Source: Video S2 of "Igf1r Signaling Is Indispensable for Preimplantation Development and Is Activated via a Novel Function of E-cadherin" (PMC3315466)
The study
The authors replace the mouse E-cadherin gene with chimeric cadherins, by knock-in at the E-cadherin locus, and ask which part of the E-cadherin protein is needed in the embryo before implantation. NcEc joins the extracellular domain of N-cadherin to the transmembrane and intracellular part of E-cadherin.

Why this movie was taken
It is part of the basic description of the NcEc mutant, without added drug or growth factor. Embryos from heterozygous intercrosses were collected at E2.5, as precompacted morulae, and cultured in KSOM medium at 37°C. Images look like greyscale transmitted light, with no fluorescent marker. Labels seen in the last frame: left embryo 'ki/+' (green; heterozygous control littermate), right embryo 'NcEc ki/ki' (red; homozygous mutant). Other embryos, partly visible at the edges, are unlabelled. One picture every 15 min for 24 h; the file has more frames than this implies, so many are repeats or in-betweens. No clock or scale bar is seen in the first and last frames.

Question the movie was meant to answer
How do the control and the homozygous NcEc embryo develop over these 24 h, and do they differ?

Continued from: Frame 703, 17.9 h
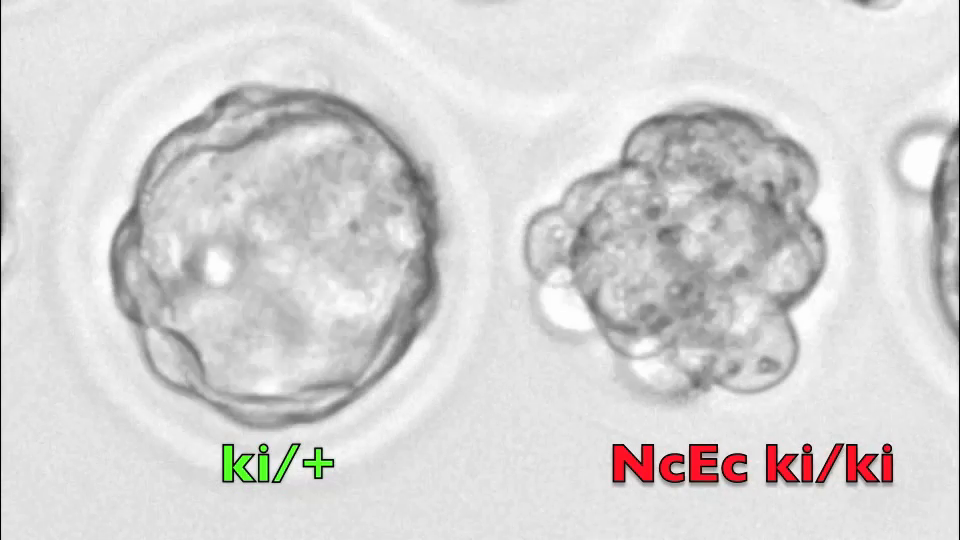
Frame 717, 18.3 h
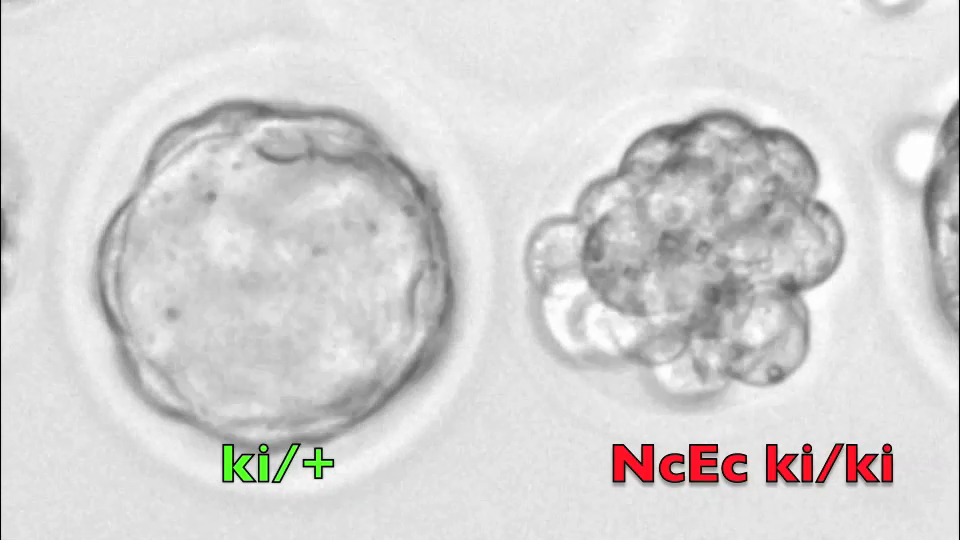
The heterozygote's blastocyst keeps refilling, more slowly than just after its collapse. Its diameter gains about 4 to 5%, or some 15% in volume, so the resealed trophectoderm is still retaining pumped fluid. The thick cell on its lower left flattens as the wall stretches. A small rounded profile at the opposite wall by 18.2 h gives way to a flatter lens at 18.3 h, while lens-shaped cells newly indent the cavity at the top. Trophectoderm cells may be rounding and re-spreading, or the embryo may be rolling. An inner cell mass remains unclear.

The homozygote loosens again: its upper lobes become rounder and the creases between them deepen, so the last spreading of NcEc contacts was also short-lived. The clear body beside the small protruding cell enlarges into a pale region with curved outlines inside, so my polar-body suggestion now looks unlikely. Swollen blebs, small fluid pockets or pale cells rolling into view all fit. Local fluid accumulation is possible, but most of the embryo stays lobed, without a single cavity under a smooth, stretched wall.

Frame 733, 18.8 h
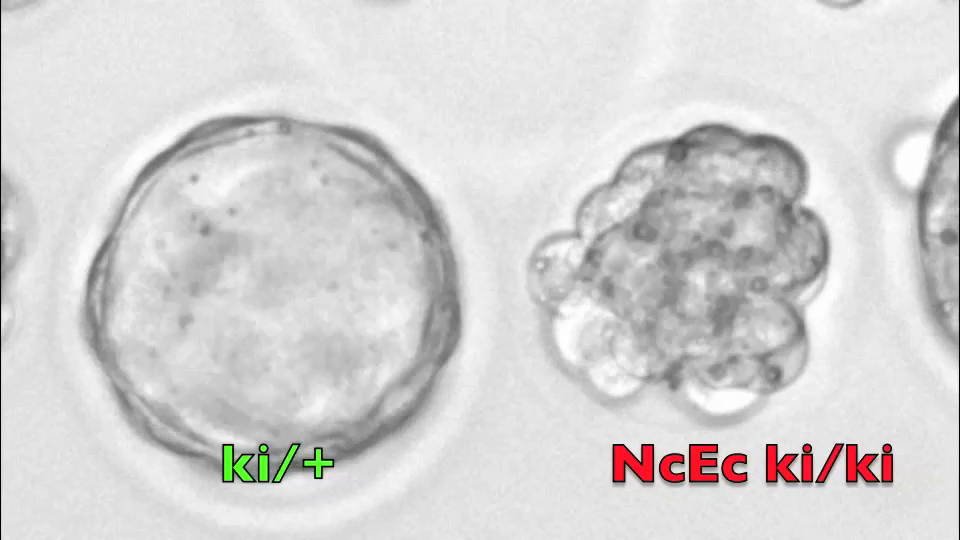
The heterozygote's blastocyst keeps refilling, gaining about another 4% in diameter, or 10 to 15% in volume, so the resealed trophectoderm is still retaining pumped fluid. The lens-shaped cells that indented the cavity at the top flatten into the wall by 18.6 h and do not return. That fits rising pressure stretching them, as happened soon after the collapse, though a roll of the embryo could contribute. No compact inner cell mass is clearly in view.

The homozygote's contacts draw together once more. From 18.6 h the large rounded core cell loses its outline, and by 18.8 h the core is one granular mass with shallower creases above it. The cluster gains no size and keeps notches at its sides, so this looks like another partial spreading of NcEc contacts, or rolling. A second clear body, at the lower margin, becomes a bright, smooth-edged crescent. With the pale region beside the protruding cell, it suggests local fluid in blebs or pockets. These spaces stay separate and peripheral, so no shared blastocoel is evident.

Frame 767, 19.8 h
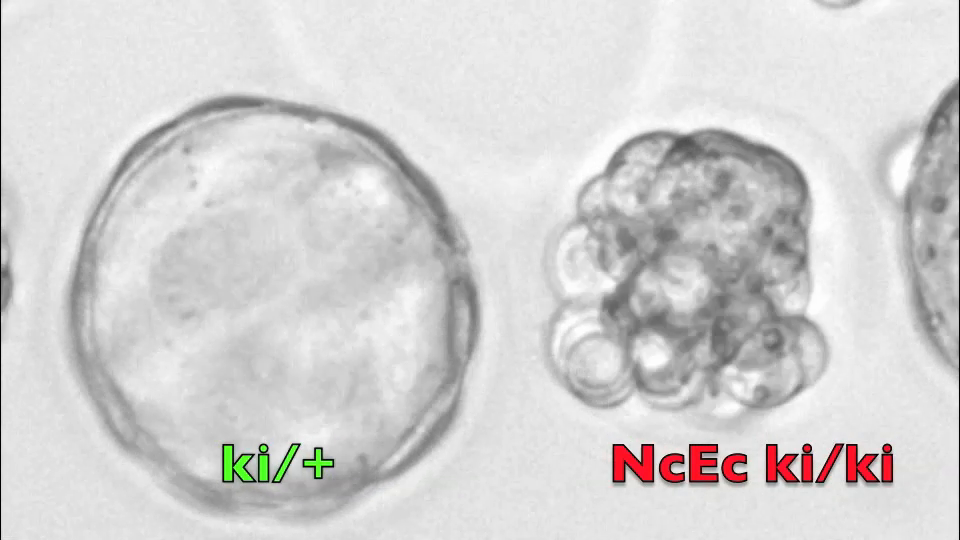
The homozygote seems to handle fluid locally, without building one sealed compartment. The pale region beside the small protruding cell resolves by 19.5 h into a smooth, rounded lobe with a second outline nested inside, and this persists at 19.8 h. A pale centre appears in the core from 19.5 h and another bright spot lies near the lower margin by 19.8 h. The nested outline would fit a cell containing a large vacuole, or a bleb overlapping a cell. In other work, vacuoles appear occasionally in mouse embryos with defective cell-cell adhesion, and even single-celled embryos can pump fluid into them (PMC8096435), so transport may be active here without shared sealing. The bright lower crescent noted earlier is replaced by pale lobes, so it was not a growing cavity. The cluster gains little size and its creases deepen again.

The heterozygote's blastocyst refills steadily, gaining roughly 7 to 9% in diameter, or about a quarter in volume. Its trophectoderm smooths and thins as the seal holds. A faint darker patch within its outline could be an out-of-focus inner cell mass.

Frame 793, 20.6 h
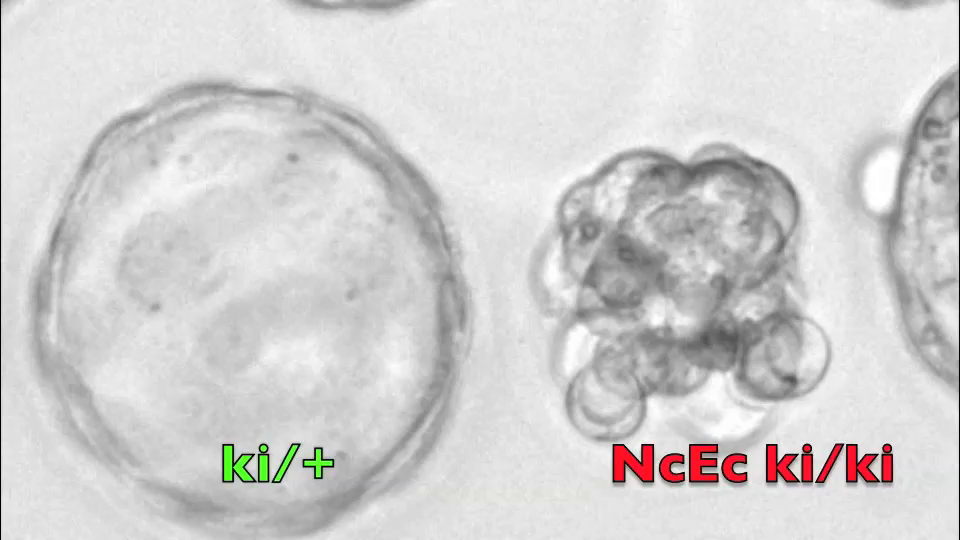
The homozygote's outer cells round up and separate further, and its fluid still seems to collect cell by cell. The lobe with nested outlines persists and protrudes farther. The lobe at the opposite lower corner, granular at 19.8 h, becomes clear and thin-walled by 20.6 h, with its granular material drawn to one side. A large vacuole or a bleb over a cell would explain both lobes, which strengthens the idea of transport without shared sealing, though a roll could contribute. The pale core centre and lower bright spot, which I counted as fluid, are gone by 20.1 h, so they are weak evidence. From 20.3 h a crease separates the lower cells from the core; NcEc contacts keep the cells together but not spread into an epithelium.

The heterozygote's blastocyst gains about 6% in diameter, or nearly a fifth in volume, so its trophectoderm remains sealed. The darker patch persists, still fitting an out-of-focus inner cell mass or trophectoderm seen face-on.

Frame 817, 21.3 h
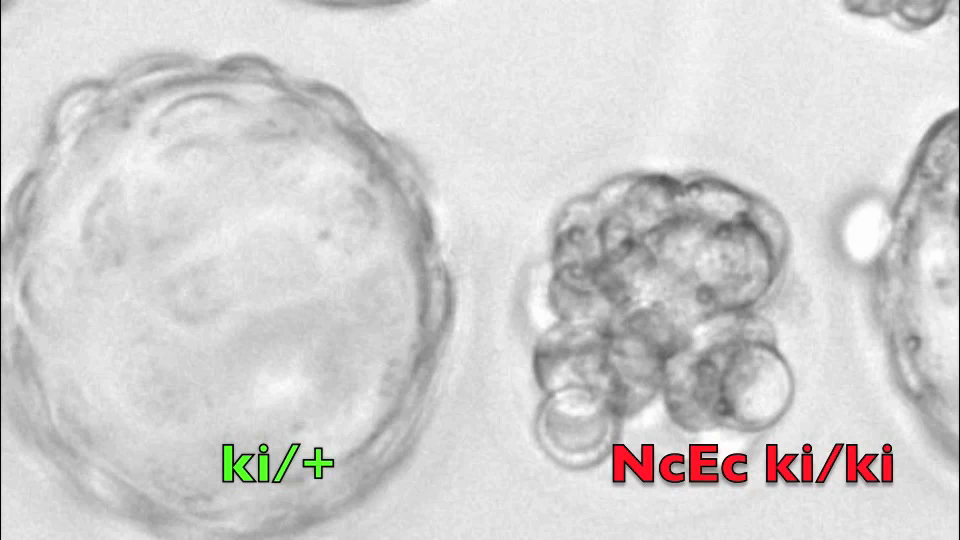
The homozygote still collects fluid in separate compartments. In its lower right lobe a clear, smooth-walled sphere becomes more distinct until, by 21.3 h, it sits against granular cytoplasm pushed to one side, as a large vacuole or bleb would. The opposite lower lobe keeps its nested outline. Both persist through the shifting of neighbouring cells, which makes chance overlap less likely. The crease below the core opens further, and a gap now separates the two lower groups of cells. From 20.7 h a faint granular patch lies outside the cells beside the core; it looks like debris or a spent fragment, so some cell breakdown is possible. Above, a pale crescent widens around the core from 21.0 h; it could be an outer cell spread over enclosed ones or a thin fluid space. The cluster shows no overall swelling, so no shared seal is evident.

The heterozygote's blastocyst stays open and slightly wider, but its smooth wall becomes scalloped from 21.0 h as lens-shaped trophectoderm cells bulge outward. A similar outline preceded the collapse at 17.4 h, so pressure may be starting to fall. However, the embryo is now wider than before that collapse, so highly stretched cells bulging, perhaps through a thinning zona, or rounding for division would also fit. No collapse has occurred yet.

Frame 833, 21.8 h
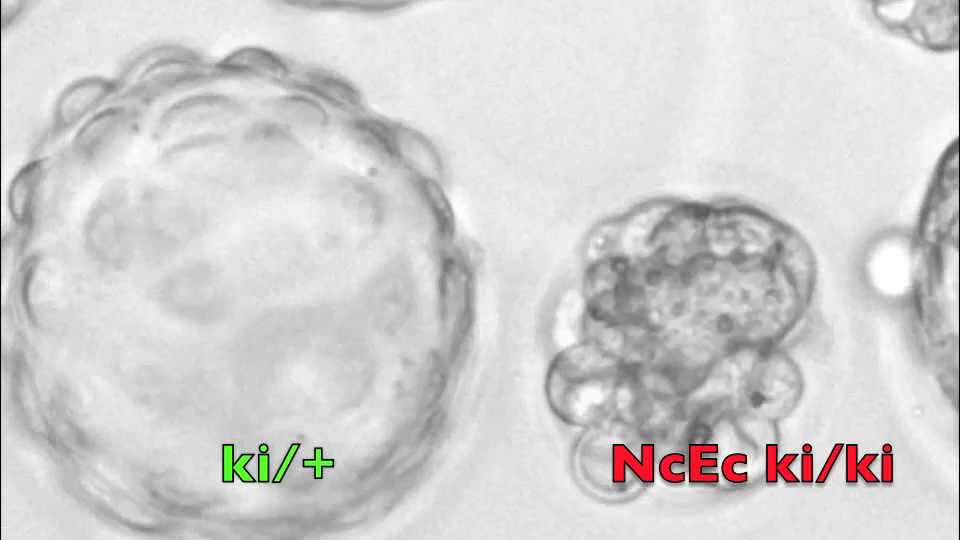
The homozygote's cells keep rearranging without forming one sealed epithelium. Under the core, a pale granular cell that was barely visible at 21.3 h rounds into a full lobe by 21.6 h. The clear sphere below it shifts downward and is then partly hidden by the label, though thin curved walls still show there, so its loss cannot be claimed. The opposite nested lobe persists. Over the core, the pale crescent now contains granules and a cell-like profile, which favours an outer cell spread over enclosed ones rather than a fluid space. NcEc may therefore support local spreading, but deep clefts remain below and the cluster gains no size.

The heterozygote's trophectoderm cells bulge outward more strongly, especially along the upper wall, while the cavity stays about as wide. The scalloping has therefore not led to collapse, which weakens the warning at 21.3 h. Partial loss of wall tension remains possible, as does cell rounding, although no division is resolved.

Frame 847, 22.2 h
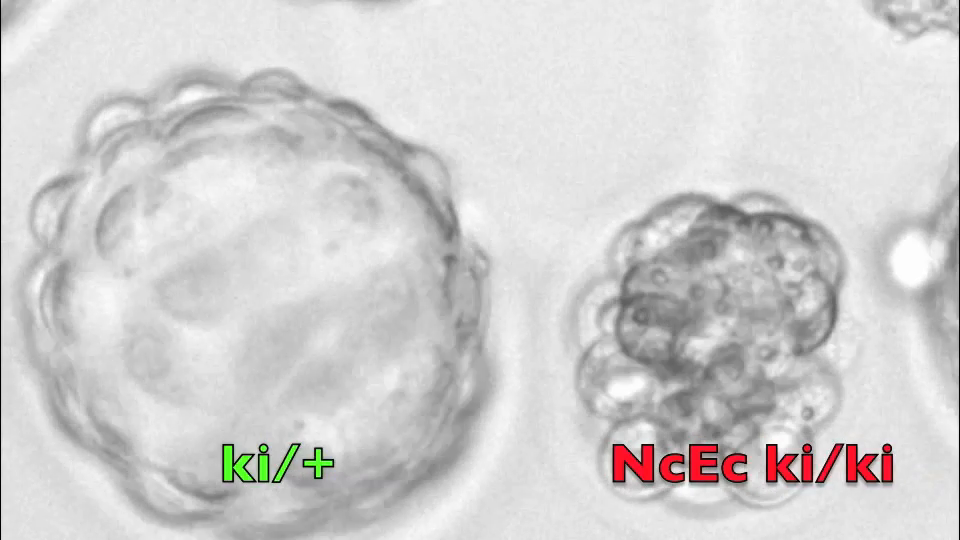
The homozygote's core draws together again, but its outer cells still do not join into a sealed layer. The crease between the core and the cells above it blurs from 21.9 h, and by 22.2 h they form one rounded granular mass. Brief spreading of NcEc contacts or a roll of the cluster would both fit. Pale outer cells border this mass as separate lobes, including small rounded profiles where a pale gap lay on its left, so the local enclosure suggested at 21.8 h has not become a continuous epithelium. The clear, thin-walled sphere at the lower right reappears above the label by 21.9 to 22.0 h, and the nested lobe persists, which supports lasting local fluid stores. The cluster gains no size.

The heterozygote's trophectoderm cells bulge further outward along the upper and left walls. Its width holds, but its upper wall lowers slightly, so the blastocyst may have lost a little fluid and wall tension; a slight roll could contribute. The cavity stays open, without collapse.

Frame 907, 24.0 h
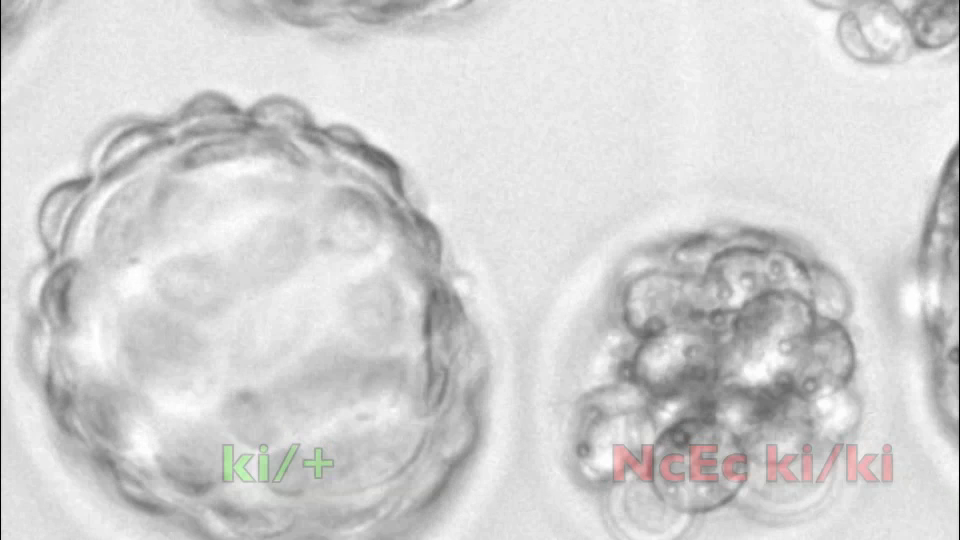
The heterozygote ends as an expanded blastocyst, perhaps starting to hatch, while the homozygote ends as a lobed cluster without a blastocoel. At 22.4 h the control narrows by about 8%, or roughly a fifth of its volume, in one recorded step and its wall turns smoother. It regains most of its width by 23.4 h, so a partial contraction probably resealed and refilled. Shrinkage exposes the zona as a clear band around the lower half, but the band cannot be followed over the upper side, where trophectoderm cells bulge as beads. The beads return as the embryo widens, so they go with high stretch more than with falling pressure, and these cells may be pressing through a thinned or opened zona. No inner cell mass is clearly resolved here.

The homozygote's core stays drawn together until 22.8 h, then its cells round apart from 23.1 h, and by 24 h deep creases separate many blastomeres. A small dark-rimmed body stands at its margin at 22.7 to 23.0 h, and faint granular material lies outside the cells, so fragmentation or cell loss is possible. Pale cell centres and thin-walled lower lobes fit vacuoles or local fluid, without overall growth. In this pair, NcEc supports cohesion and repeated, temporary contact spreading but no visible functional trophectoderm. Failed polarity, junction assembly, adhesion strength or cell survival could each explain this; later recovery cannot be excluded.

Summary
A preimplantation embryo makes its first epithelium by spreading cell contacts, polarising and sealing outer cells, then pumping fluid inward. Adhesion holds the contacts while cortical actomyosin widens them; seal and pumping are inferred here from cavity behaviour. At 0 h both embryos were loose, rounded blastomeres. The heterozygote flattened from about 1.5 h, was nearly smooth by 4 to 4.5 h, then became lobed again. It cavitated around 10 h and was a blastocyst by 10.8 h, after a step in which recording time was probably lost. It expanded, shrank briefly at 11.6 to 11.8 h, collapsed at 17.3 to 17.4 h, refilled, and contracted partly at 22.4 h, so its trophectoderm could reseal. It was still expanded at 24 h, perhaps starting to hatch.

The homozygote apparently divided later, compacted partly at 7 to 9 h and had loosened by 10.8 h. Its contacts then spread and retracted repeatedly. Clear, thin-walled lobes appeared late, with a little granular material outside the cells, but the cluster never swelled: its overall width stayed within about 5% of the start until its lower lobes met the label. NcEc, perhaps with residual maternal E-cadherin, held the cells together without visible blastocyst formation.

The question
They differ: the heterozygote forms an expanding blastocyst, while the homozygote compacts late and temporarily and never forms a shared blastocoel. The movie clearly answers this for the pair. At 0 h they look alike; at 11.5 h a stretched trophectoderm encloses the control's cavity while the mutant is solid; 17.2, 19.8 and 24 h show the gap persisting. The cause is only partly addressed. Continued rearrangement argues against simple early arrest, but polarity, junctions, adhesion strength, signalling and cell death were not measured. In the paper's companion movies, NcEc homozygotes given iloprost or Igf1 do form cavities, so NcEc contacts can support a seal under those conditions; missing signalling or survival is therefore as plausible as weak adhesion. One labelled embryo per genotype cannot show penetrance, and later recovery cannot be excluded. The file holds 162 distinct pictures; at one per 15 min these would span about 40 h, so the labelled times may understate real durations.

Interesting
1. Mutant contacts spread and retracted repeatedly (9.1, 10.8, 11.5, 11.7, 18.8 and 24 h). NcEc may form contacts it cannot stabilise against cortical tension; division or rolling could contribute. Confidence: moderate. Test with membrane and myosin reporters in 3D, contact-angle measurements and mild myosin inhibition.

2. Clear, thin-walled lobes with nested outlines persisted in the mutant from about 19.5 h. Its cells may transport fluid into vacuoles without a shared seal, as reported occasionally in adhesion-defective mouse embryos (PMC8096435); blebbing or degeneration could look similar, and speckled remnants at 16.6 h and from 20.7 h hint at some cell breakdown. Confidence: low to moderate. Test with membrane dye, extracellular dextran, ouabain, and staining for ZO-1, apical markers and cleaved caspase-3.

3. The control's trophectoderm scalloped before and during fluid loss (17.2 to 17.3 h), but also while fully expanded (21 to 22.2 h, and again from 23.3 h). The first episode fits falling wall tension. In the later ones, beaded cells lie where no zona band can be followed, as in hatching trophectoderm of a companion movie, so they may be pushing through a thinned or opened zona; rounding for division remains possible. Confidence: moderate for the pattern, low for cause. Test with a zona label plus pressure, junction and chromatin measurements in many blastocysts.

